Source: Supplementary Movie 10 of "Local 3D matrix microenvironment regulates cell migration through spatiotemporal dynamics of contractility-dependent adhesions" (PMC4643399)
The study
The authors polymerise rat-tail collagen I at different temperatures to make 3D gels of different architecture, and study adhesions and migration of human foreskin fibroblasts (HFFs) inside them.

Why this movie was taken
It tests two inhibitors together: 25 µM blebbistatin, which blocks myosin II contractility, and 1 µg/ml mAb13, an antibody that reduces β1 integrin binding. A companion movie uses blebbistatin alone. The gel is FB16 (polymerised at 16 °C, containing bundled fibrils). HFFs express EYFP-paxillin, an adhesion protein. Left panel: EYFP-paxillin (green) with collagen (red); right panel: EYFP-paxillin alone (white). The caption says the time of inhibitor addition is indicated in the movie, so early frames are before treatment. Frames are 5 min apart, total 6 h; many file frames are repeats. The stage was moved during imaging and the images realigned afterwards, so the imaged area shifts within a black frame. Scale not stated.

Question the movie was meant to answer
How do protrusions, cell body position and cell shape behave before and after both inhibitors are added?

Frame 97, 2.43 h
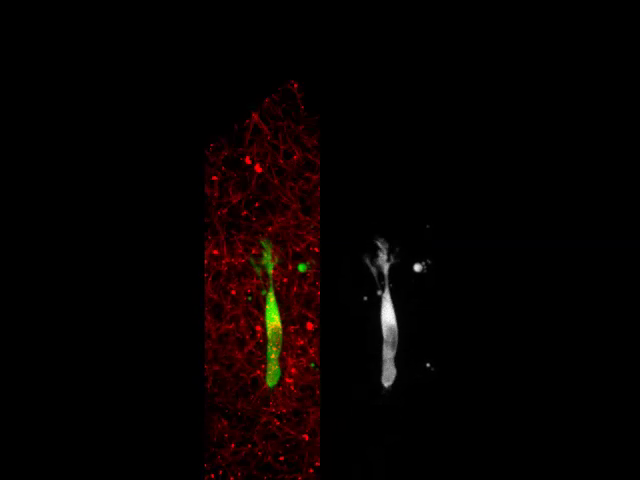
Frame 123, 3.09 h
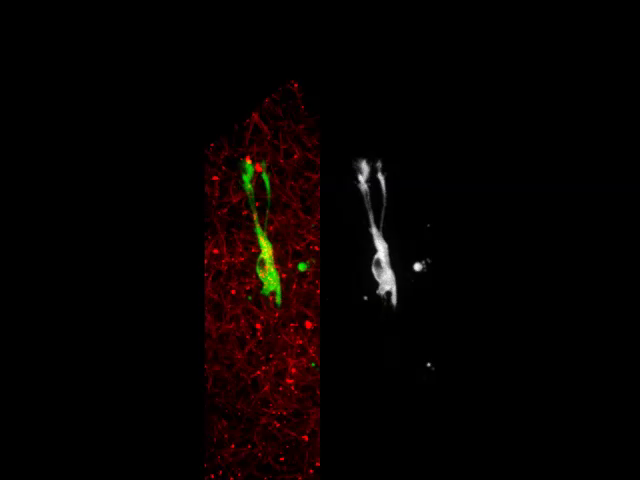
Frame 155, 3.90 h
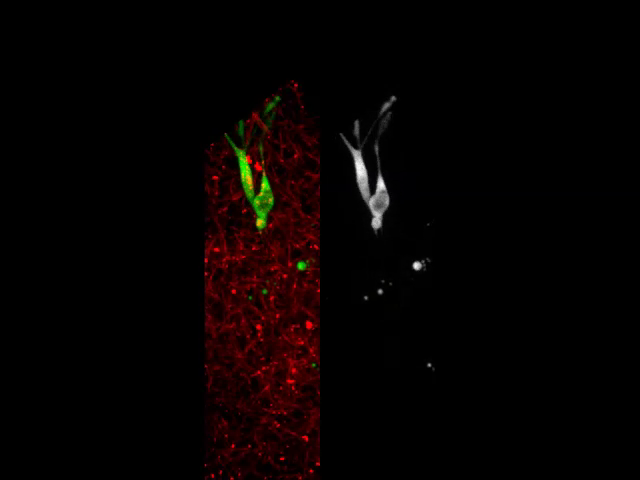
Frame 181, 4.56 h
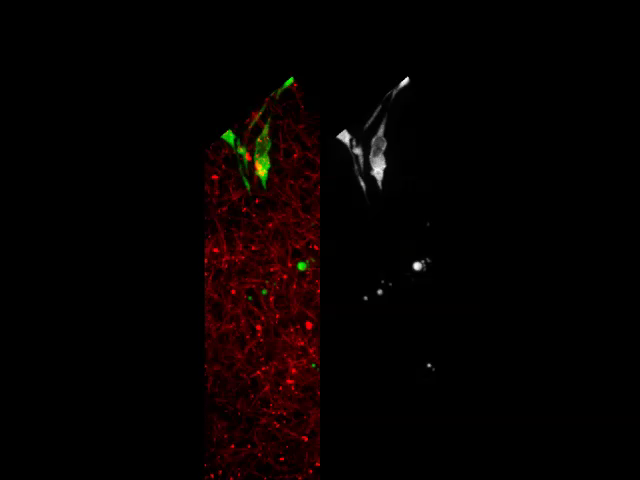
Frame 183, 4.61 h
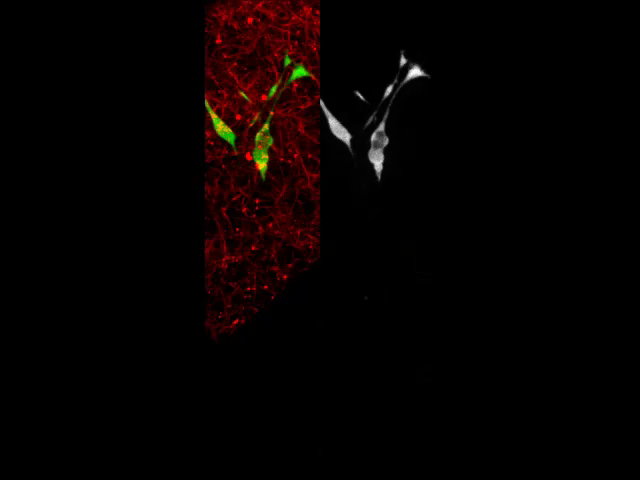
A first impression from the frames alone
The cell forks around a dense matrix clump, and the arms later part on either side of it. Frames: the front reaches two bright, nearly stationary collagen-channel clumps at about 3.1 h. It passes on both sides of them, fills both arms, and the nucleus commits to one arm. By about 4.0-4.1 h the arms have parted with the clumps still between them. The clumps barely move, so they are neither pushed aside nor pulled in. Inference: a local obstacle, and not only a general failure to retract branches, may have turned competing protrusions into a lasting fork. A cell with weak contractility probably cannot pull the losing arm back around an obstruction, so the arm thins and breaks at the crotch. Whether the clumps are in the same plane as the arms is unknown.

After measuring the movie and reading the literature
Cell splits in two; clump probably a bystander
One drug-treated fibroblast grew two front arms and split in two with two tiny collagen clumps between the arms, but the fork began before it touched them and the cell came apart behind them, so they probably did not start it, though they may have helped keep the arms apart.

The deciding test, whether the clumps lie in the plane of the arms, cannot be run on this projected movie, and there is one cell and one fork. Everything below is limited to that.

With myosin II blocked and beta1-integrin binding reduced, this fibroblast moved forward with two arms and came apart into a nucleated piece and a piece with no visible nucleus. The first reader proposed that two collagen clumps turned competing protrusions into a lasting fork.

The geometry is real. The arms pass either side of the clumps, which move only slightly more than nearby collagen. The link between arms fails between frames 157 and 160, leaving two bodies of similar paxillin signal.

The order is against the clumps as the start. The front was already branched by frames 105-115. Two arms were separate at frame 114, some 20 px short of the clumps, and at 117, about 10 px short; first touch came at 120 whatever the threshold. Position is against them as the place of breakage: the crotch was last about 23 px, roughly 11 um, behind them.

Some measurements favour a supporting role. In frames 137-152 the inner arm edges are flush with the clumps. The left arm moved sideways off the left clump after first touching it. When cell material later covered the clumps, paxillin there was at first 7-28% lower than around them, which could be partial exclusion or an edge effect; the right clump later shows none. The gap narrows smoothly toward the crotch without a bulge at the clumps, as a plain V would.

I therefore favour arms that simply were not withdrawn, at 0.62, with the clump as a stabilising obstacle at 0.2. The drug's role is inference. In Movie 9, one cell in blebbistatin alone keeps several branches with no detected large clump in their crotches and does not split. An untreated cell in Movie 4 keeps a fork across an open gap. So forks need neither clump nor drug; splitting was seen only here.

The paper shows this same cell in Fig 7e without collagen and stops about when the arms are still joined. Supplementary Fig 7 shows blebbistatin-alone cells only. The nearest known work is splitting of dendritic cells whose competing protrusions fail to retract. What remains is one fibroblast example of that kind. The original z-stack at frames 114-166 and counts in many treated cells would decide it.

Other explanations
1. In-plane obstacle that stabilised a fork it did not start. For: flush inner edges, left arm's sideways shift, early paxillin dips of 7-28%, nearly still clumps. Against: gap profile is a smooth V with no bulge; crotch about 23 px short of the clumps at the split; nucleated body later covers the right clump with ratio 0.95-1.07 in frames 166-181. Needs z-data. Probability 0.2.
2. Contact guidance along separate fibres. For: the paper reports protrusions following bundles; Movie 4 shows it. Against: no fibre under each arm measured here. Probability 0.13.
3. Two cells or overlap in projection only. Against: one continuous body with one visible nucleus before the split. Probability 0.03.
Light damage with blebbistatin could add to the breakage; the supplement describes a red blocking filter. Probability 0.02.

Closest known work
PMC7265309 (opened), nearest: dendritic cells with unretracted competing protrusions rupture into motile pieces in branching channels and lose coherence in collagen (nocodazole, nocodazole plus Y27632, or Lfc loss, over 25% fragmenting into cytoplasts). Y27632 alone leaves long protrusions in separate channels with no decision. Same: unresolved arms then splitting. Differs: leukocytes, microtubule/RhoA route. Left as new: one fibroblast example under blebbistatin plus beta1 block.
PMC10150694 (opened): neutrophil-like cells split their front on an obstacle, then one front retracts. Differs: obstacle contact causes the fork; no fragmentation even with nocodazole.
PMC4643399 (source, opened): protrusion and release under these drugs; split not discussed in passages read.
PMC2816186 (recalled, myosin-IIA and coherence): not in the open collection, so untested.

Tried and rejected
Clump pushing or pulling: none meaningful. Split as a registration jump: rejected, it precedes frame 183. My first claims that contact began at frame 123, that arm spacing stayed constant and that there was no paxillin shadow: corrected after checks. Random-placement test: too dependent on blob choice and made after viewing. Searches for fibroblast or lymphocyte fission in collagen gave nothing closer.

